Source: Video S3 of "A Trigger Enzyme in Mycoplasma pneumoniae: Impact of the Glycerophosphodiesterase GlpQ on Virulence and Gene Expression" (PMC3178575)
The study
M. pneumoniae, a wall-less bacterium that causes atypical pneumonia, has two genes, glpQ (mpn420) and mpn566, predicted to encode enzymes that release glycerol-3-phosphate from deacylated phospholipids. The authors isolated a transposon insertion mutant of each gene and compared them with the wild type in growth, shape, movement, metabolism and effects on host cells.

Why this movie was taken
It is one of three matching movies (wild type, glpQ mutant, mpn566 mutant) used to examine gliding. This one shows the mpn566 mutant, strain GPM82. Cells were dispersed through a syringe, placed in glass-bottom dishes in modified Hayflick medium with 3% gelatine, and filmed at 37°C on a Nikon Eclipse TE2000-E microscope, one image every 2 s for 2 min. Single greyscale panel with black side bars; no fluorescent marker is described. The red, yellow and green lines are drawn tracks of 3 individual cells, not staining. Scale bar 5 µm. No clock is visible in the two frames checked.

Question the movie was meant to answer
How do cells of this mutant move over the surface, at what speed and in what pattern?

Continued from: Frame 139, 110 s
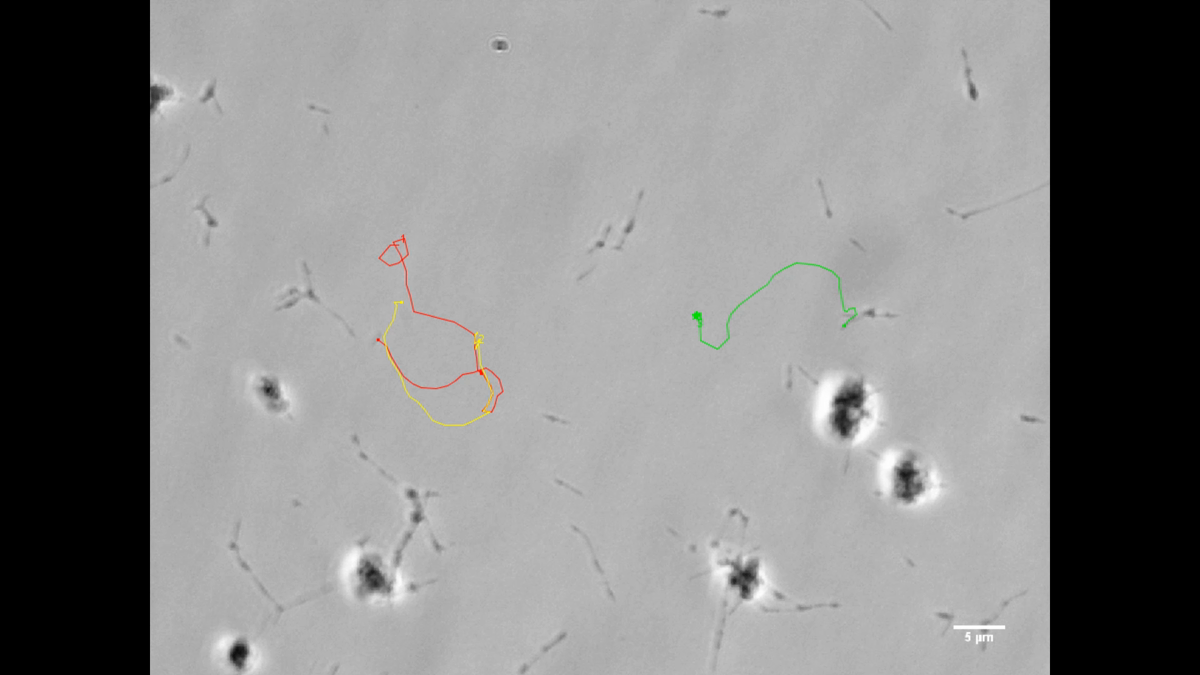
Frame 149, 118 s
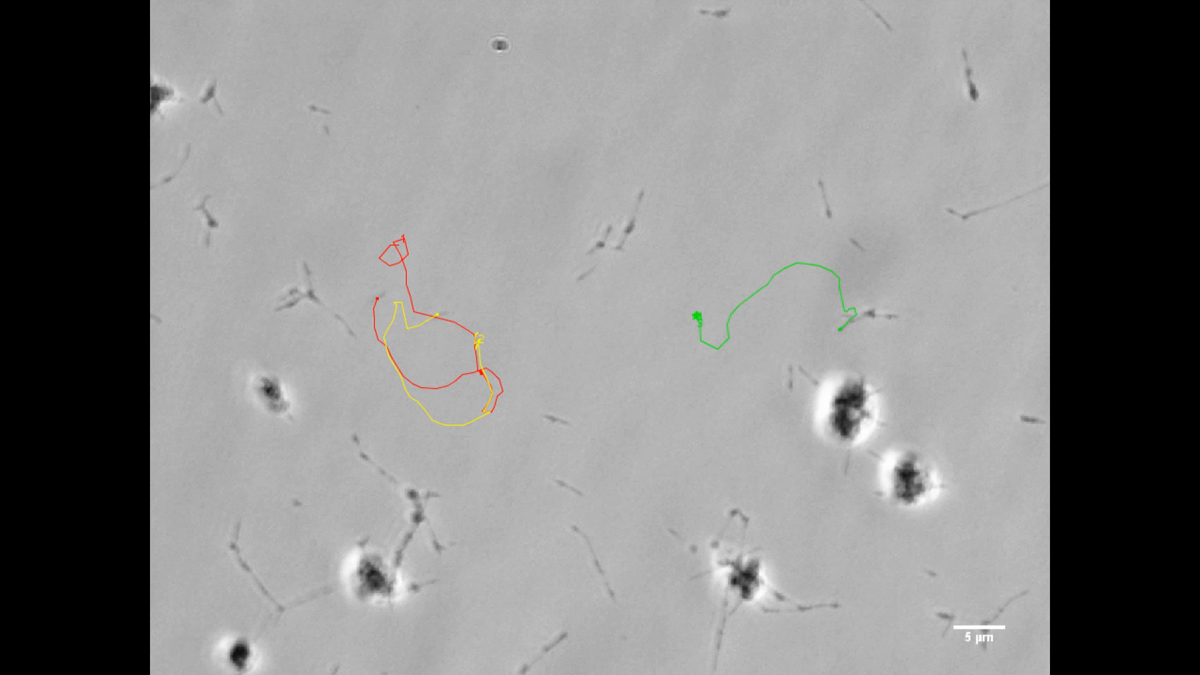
Gliding in this mutant stays intermittent: two tracked cells keep moving while cell 3 stalls again. I was too quick to say cell 3 was pulling away, because it gains only about 0.5 µm in 8 s. Its adhesins, or its rear at the three-armed group, probably still hold it.

Cell 2's short step at 110 s led into a sharp turn, not a stop. It covers about 2.6 µm in the next 2 s, the fastest step so far, though mark placement may inflate it. It then swings about 100° in the opposite sense and continues at 0.5-0.8 µm/s toward cell 1's early path, so its turning sense is not fixed either. Cell 1's track curves through about 4.3 µm at 0.5 µm/s.

A small untracked cell below the right-hand clumps hardly moves for 4 s, then glides about 2 µm while its body realigns, so release is again followed directly by near-full speed. The short cell near the left edge moves about 3 µm, to the border of the field. Clumps stay anchored. MPN566 is thus dispensable for running, turning and restarting; any subtler effect needs the wild-type comparison.

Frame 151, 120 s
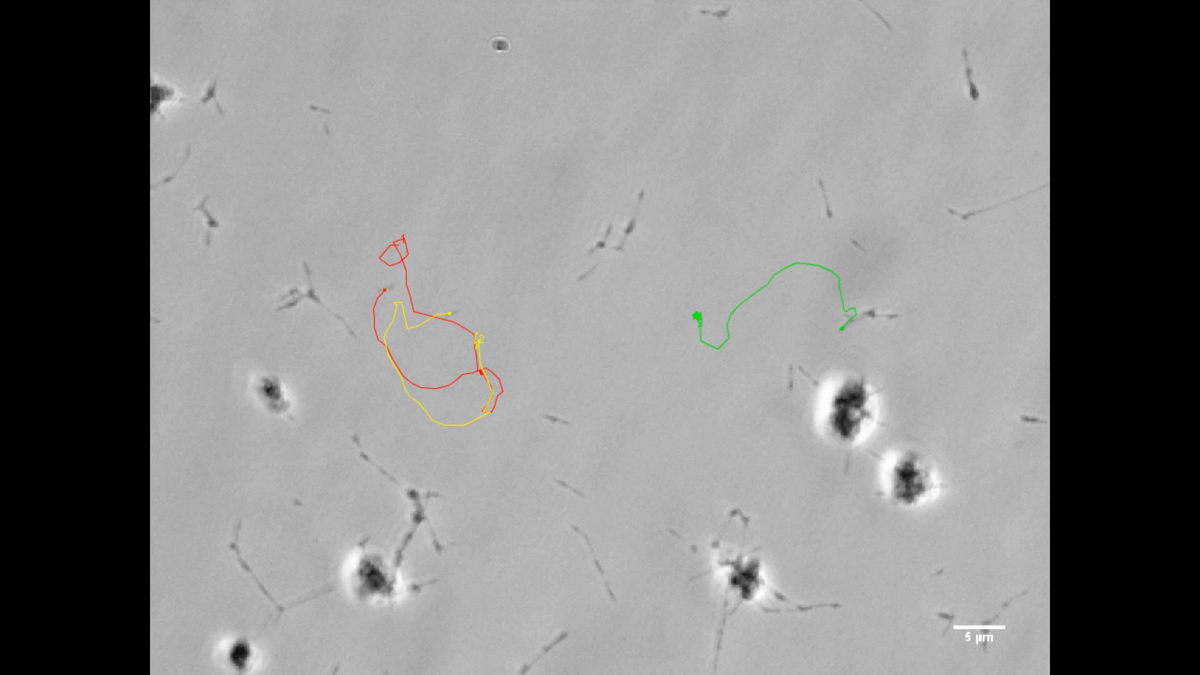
Gliding in the mpn566 mutant ends as it has run throughout, with some cells travelling and others held. The cell on cell 1's track advances about 1.1 µm and bends some 15-20° toward the side its faint body already pointed to at 118 s, again suggesting that the body realigns before the cell follows. Cell 2 gains about 1.1 µm along a gently curving course, having just crossed cell 1's early path without visible slowing. Both move at about 0.5-0.6 µm/s. Cell 3 shifts only about 0.3 µm, within its jitter, so it is probably still held by its adhesins or at the three-armed group.

The small cell below the right-hand clumps moves nearly 1 µm while its body swings some 60°, consistent with a tight curved glide. The short cell at the left edge is gliding out of view, with only its rear end still in the field.

Over 2 min, mutant cells repeatedly ran at about 0.5-0.7 µm/s, curved either way, and stalled and restarted. The motor evidently works without MPN566; whether speed or pausing is altered needs the wild-type movie and more cells.

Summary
*M. pneumoniae* has no wall; from other work, an internal cytoskeleton shapes the cell and a polar attachment organelle grips sialylated glycans and pulls it forward. Cells of the mpn566 mutant kept their elongated shape, attachment and gliding. Cell 1 glided from the first seconds, looped by 16 s, ran straighter, then met stationary cell 2 at about 36 s. One of the two left by 44 s and stalled nearby (about 48-62 s); their marks overlap, so the tracks may have swapped identities. Cell 3 was held for nearly a minute with its body swinging about one site, released at about 56-58 s, then ran in broad arcs until it met a three-armed group at 96 s, where it mostly stayed to 120 s. Cell 2 and the stalled cell both moved off at about 64 s and then curved widely. Untracked cells also glided: one crossed an anchored filament and left at the bottom edge by 50 s, and a short cell stopped for about a minute, then ran from 78 s to the left edge. Clumps and most filaments stayed anchored, probably because many contacts or opposing organelles hold them. Stalls probably reflect adhesins that have not released.

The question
Mutant cells move in runs of about 0.5-0.7 µm/s, separated by pauses lasting seconds to more than a minute, so the tracked cells average only about 0.3-0.45 µm/s. Paths are mostly smooth arcs, with some tight loops and sharp turns, and bend in either sense. Curving costs displacement: cell 1's track is roughly 55 µm long but ends about 5 µm from its start, whereas cell 3's ends about 14 µm away. The frames at 44, 56, 96 and 120 s show this best. In the matching wild-type movie, six tracked cells run at about 0.3-0.4 µm/s and also loop, pause and restart, so nothing here shows the mutant gliding more slowly; its three tracked cells ran somewhat faster. The movie answers partly: with one movie per strain, three chosen cells, mark placement and possible identity exchange, the speed difference cannot be assigned to MPN566.

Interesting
Long-held cells reach running speed within seconds (cell 3, 56-62 s; cell 2, 64 s; the untracked short cell, 78-86 s). Gliding may switch between held and running states, set by adhesin release rather than motor strength. I am fairly confident of the restart, less of its cause. In other work, free sialylated ligand slows or releases gliding cells but does not free stationary ones (PMC8498583), so held cells may be bound differently. Pause statistics from many cells, with and without ligand, would test it.

Contact sometimes holds cells: cell 1 at cell 2 (about 36-40 s) and cell 3 at the three-armed group (from 96 s). A wild-type cell likewise stops at a clump's projecting arm from about 60 s to the end of its movie, so this is not special to the mutant. Yet two untracked mutant cells crossed anchored filaments (within 0-8 s and 38-44 s) and went on. Organelles may bind a neighbour only in some encounters, which could seed clumps; coincidence remains possible. Compare pause rates at contacts and in open space, with the organelle fluorescently tagged.

Bodies often point along a new heading before the cell follows. The clearest case is the unmarked short cell near the left edge: at its turns between 84 and 106 s its long axis lay within about 25° of the next step but 35-80° from the last one. Steering may therefore begin with organelle realignment or body flexing. Confidence is moderate, because this rests mainly on one cell, and in tracked cells the marks hide the body. Faster imaging of tagged organelles without drawn tracks would test it.

